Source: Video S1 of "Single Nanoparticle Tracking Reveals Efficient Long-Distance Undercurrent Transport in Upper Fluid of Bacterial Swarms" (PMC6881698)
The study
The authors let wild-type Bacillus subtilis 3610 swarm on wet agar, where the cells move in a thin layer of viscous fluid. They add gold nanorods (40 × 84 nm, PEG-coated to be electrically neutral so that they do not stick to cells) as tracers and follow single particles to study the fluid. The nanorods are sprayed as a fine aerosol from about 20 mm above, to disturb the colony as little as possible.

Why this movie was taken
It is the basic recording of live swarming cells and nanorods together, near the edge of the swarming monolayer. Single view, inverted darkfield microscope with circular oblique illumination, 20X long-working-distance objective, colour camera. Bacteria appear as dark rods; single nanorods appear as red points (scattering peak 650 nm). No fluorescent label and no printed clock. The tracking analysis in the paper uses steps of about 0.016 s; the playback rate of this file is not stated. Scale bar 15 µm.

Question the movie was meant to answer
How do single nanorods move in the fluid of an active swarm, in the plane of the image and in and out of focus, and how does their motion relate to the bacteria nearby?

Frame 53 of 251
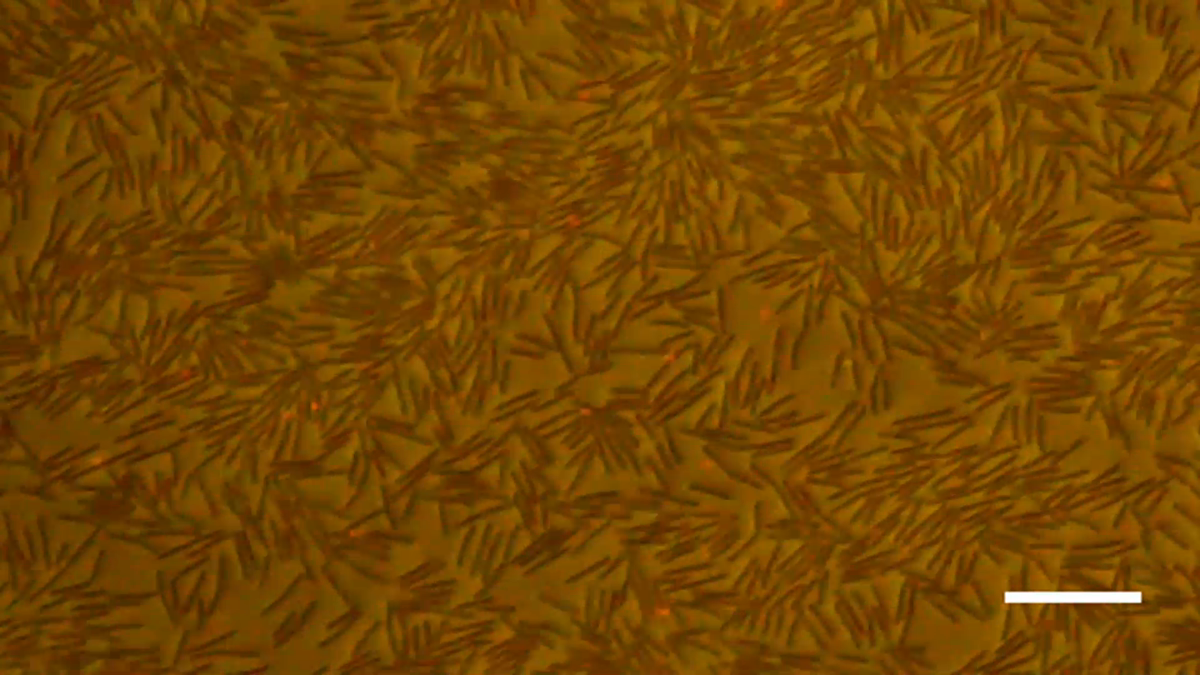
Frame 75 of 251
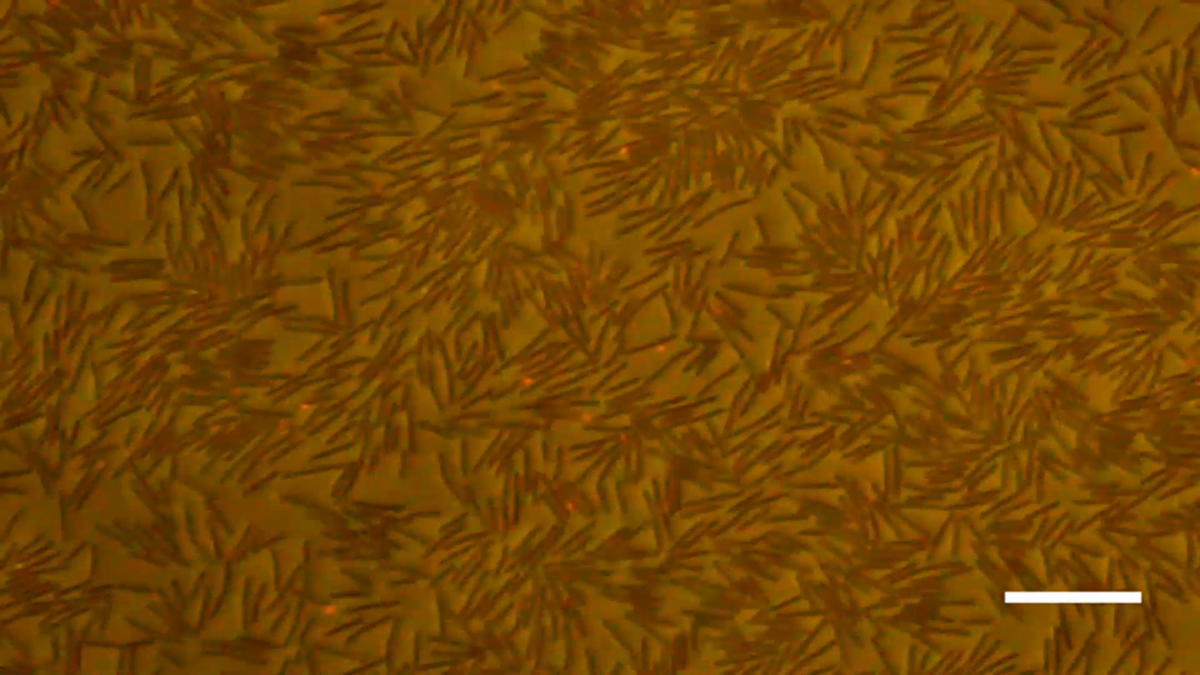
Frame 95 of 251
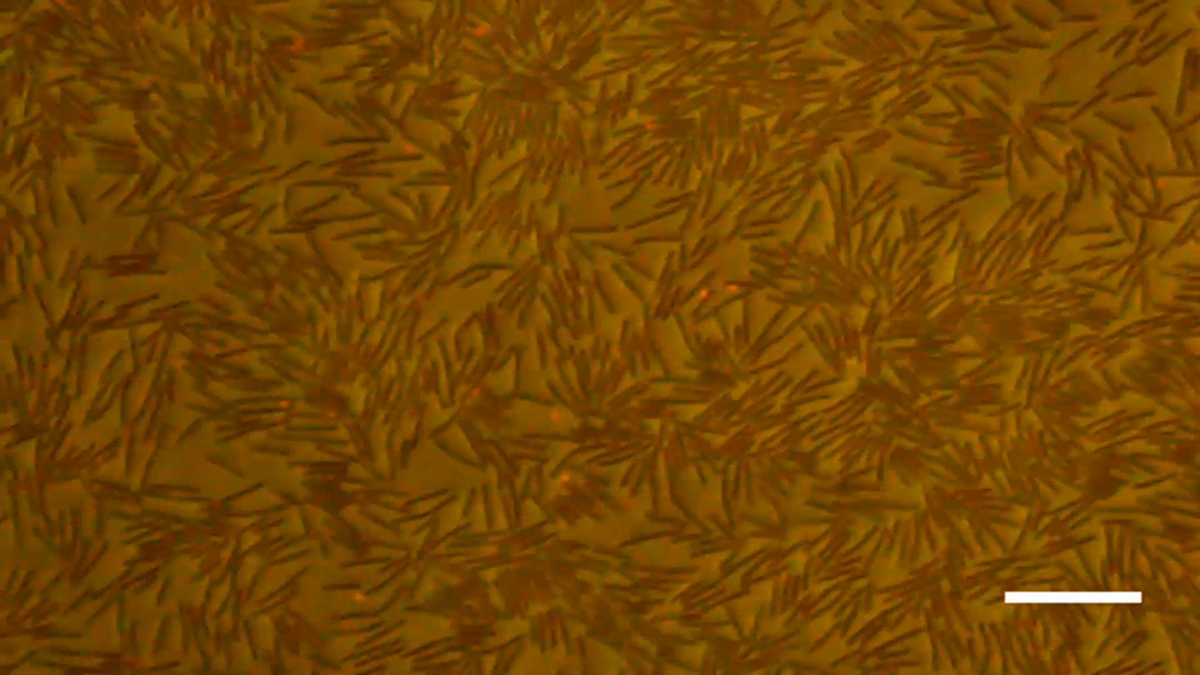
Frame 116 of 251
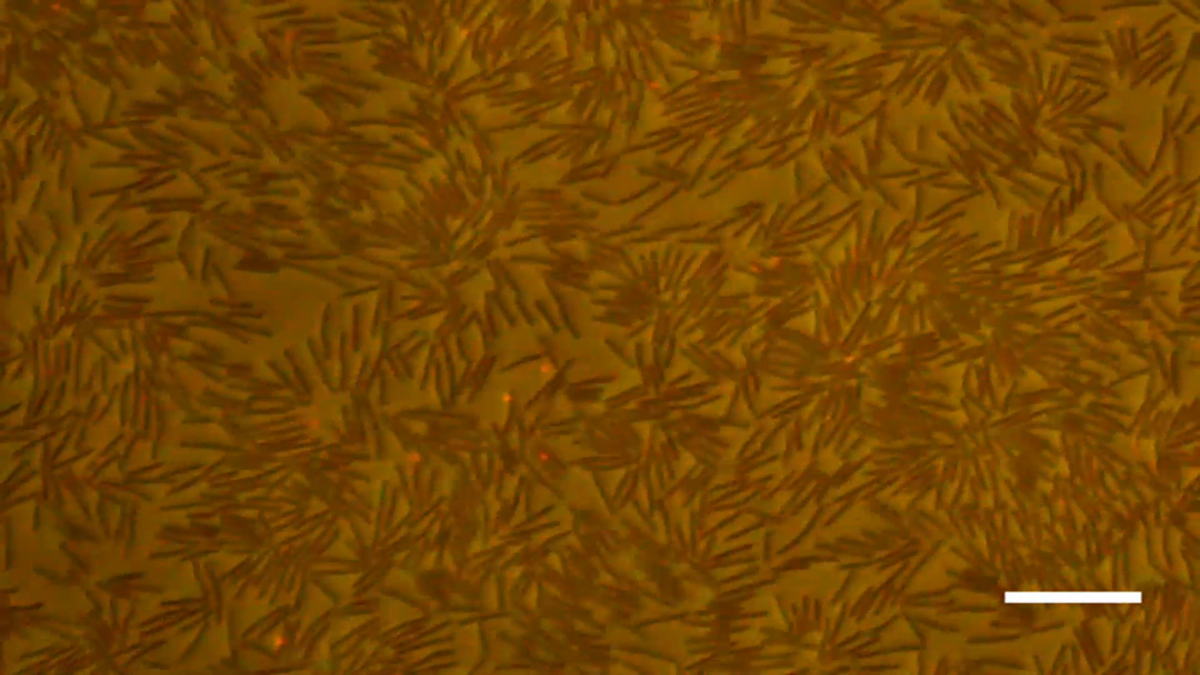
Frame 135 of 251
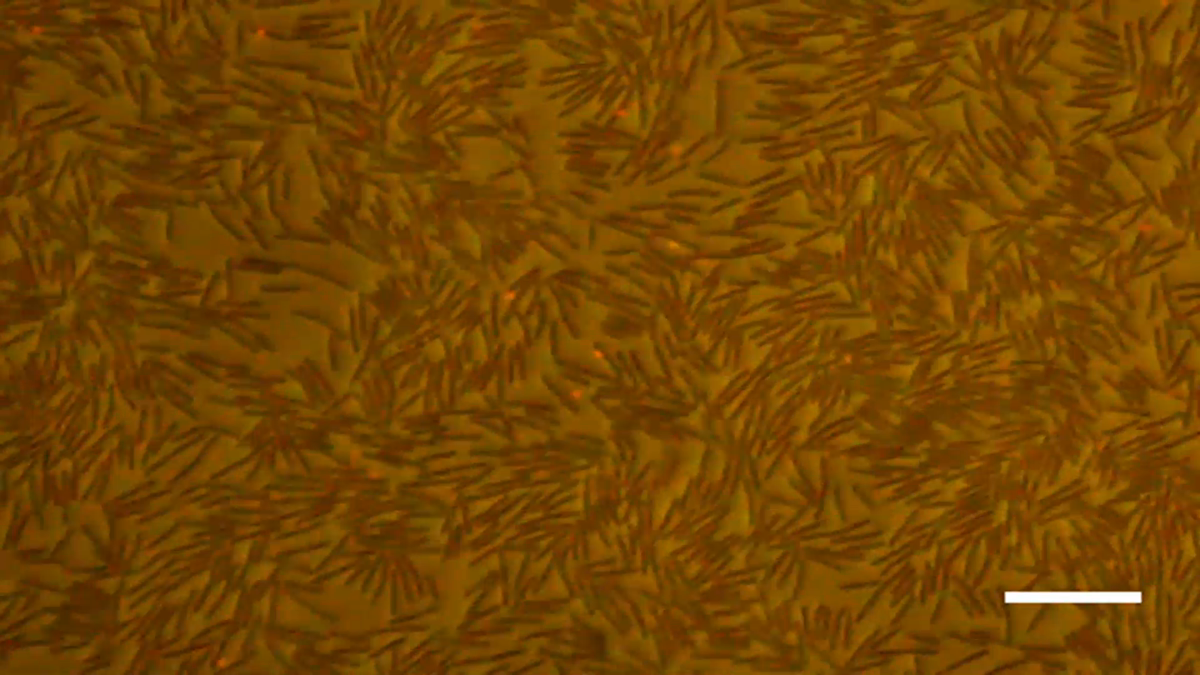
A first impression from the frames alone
Nanorods are held at radial-cluster hubs and released when the cluster changes. Frames: one tracer stays within about 1 µm beside a hub, then moves about 7 µm in six frames as cells stream across. Another stays within about 3 µm at the edge of a long-lived hub, then leaves by 4-5 µm once that cluster breaks up. Inference: hubs may be stagnation points between opposed cell-driven flows, making them short-lived traps for neutral particles and perhaps for vesicles or signals. Brief sticking to cells or agar would look similar, and there are only two clear cases. The nanorod carried off from a fan focus in frames 165-179 shows that not every focus traps.

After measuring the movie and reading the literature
Nanorods pause where bacterial groups block each other
Tiny gold rods drifting above a bacterial swarm pause for a fraction of a second mostly where cell-driven flow is slow; two pauses lay beside star-shaped knots of cells, but in this movie only 2 of 12 passes close to the centre of such a knot were mostly held.

First, what counts against the finding: the claim needs tracers to be held at hub cores more than elsewhere, and that test came out negative. Of 12 passes within 2 µm of a hub lasting about 0.2 s, 2 were mostly held; lingering and occupancy matched time-shifted controls. Power is low there (11 tracks). Release on cluster break-up was seen at most in the two cases and not tested across others. Strain was not measured, and no other movie allows the hub test.

Bacteria in a thin swarm push in small, short-lived groups, and nanorods floating above are carried by the flow. The first reader saw two rods paused at star-shaped clusters. The first pause is real: a rod stays within about 1 µm beside a cell-dense hub for about 15 frames, a quarter of a second, then moves 3.5 µm in five frames. The second rod is slow for nearly half a second, but 2-5 µm from its hub, in a gap at the cluster edge. Both leave, so permanent sticking is unlikely; one particle fixed for nearly the whole movie shows what that looks like.

My hub detector finds the visible stars, yet radial order at a rod does not predict slowing, and the five longest of 68 pauses occur where cells are not radial. What does predict pausing, on 55 tracks, is slow cell flow: lingering falls from 54 % in the slowest fifth to 2 % in the fastest. The relation weakens but persists when the rod's own image is left out. This is association in the cell layer; mechanism in the tracer layer is untested.

One result leans the reader's way. Within 4 µm of persistent hubs rods linger 42 % of the time against 24 % elsewhere. Matching for flow speed leaves an excess of 14 points (CI 2 to 24); without the two original cases it is 11 (CI -1 to 21). Thresholds were tried after the fact, so it is a lead. Case 1 also stayed put for a few frames while cells beside it moved fast.

The source already gives the main idea: 'traffic jam' stops and a 'sticking mode' in which flow at the rod is near zero. Figure 1E shows a rod held within about 1 µm for half a second between converging groups; Figure 2A shows the flow. It does not name radial hubs.

Conclusion: the pauses are real and already reported; slow flow is the best-supported association; trapping at hub cores is not supported. A role for vesicles or signals is untested.

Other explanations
1. The neighbourhood (4-5 µm) of long-lived hubs slows tracers beyond what cell-flow speed predicts. For: matched excess 0.14 at 4 µm, CI 0.02-0.24, above all time-shift nulls; for hubs >= 0.3, linger 0.78 against 0.25, but on 54 points and 7 tracks. Against: no detected excess within 2-3 µm at the main threshold, CIs touch zero without the two cases, thresholds and radii searched after the fact, shifts not independent, one movie. About 20 %.

2. Brief sticking to a cell or the agar. For: one particle at about (101, 458) stays nearly all movie. Against: both tracers leave, cells beneath case 1 change while it stays, source places tracers about 2 µm above the cells. About 5 % for these cases.

3. Tracking or compression artefact. Against: no repeated frames (mean difference never below 4.3 grey levels), spots directly visible. About 2 % for case 1; case 2 is faint in frames 194-197 (scores 43-56).

4. Chance selection of two eye-catching cases. Nulls fit this for hub cores, but power is low there: 65 points on 11 tracks within 2 µm, matched CI -0.27 to 0.26. Plausible for the word 'hub'; not for the pauses.

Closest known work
PMC6881698 (source, opened) is nearest: same pauses, release and cancelling-flow explanation. Left as new: the explicit hub test, negative at the core, with an unconfirmed excess at 4-5 µm.

PMC11135144 (passages opened): director and flow around +1/2 and -1/2 defects in swarms; net flow at +1/2 cores, three vortex pairs round -1/2 cores, lifetimes about 1 s. Same link of orientation to flow; fluorescent cells, multilayer swarm; no passive tracers or radial hubs in the passages read.

PMC4613199, PMC9145994, PMC11509676 (search summaries only): passive tracers in bacterial films or suspensions; no hub trapping mentioned there.

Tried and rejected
A loose detector gave hundreds of false spots per frame and was replaced. Instantaneous radial score and distance to instantaneous hubs: no relation to confinement. Divergence at the tracer: rho 0.04, CI spans 0; absolute divergence rho +0.19 with Rg, so stronger divergence went with more motion, not less. Accumulation at persistent hubs: none. Radial score after regressing out flow: residual rho +0.06, wrong sign for trapping. The first exclusion rule could have removed truly held tracers, so later runs dropped only the particle fixed all movie. The a check sweep stopped with an error at threshold 0.3 minus cases (too few points). The flow-matched test was then run at thresholds 0.22 and 0.26. I did not test strain rate, specified by the first reader, nor hub break-up timing across all releases.

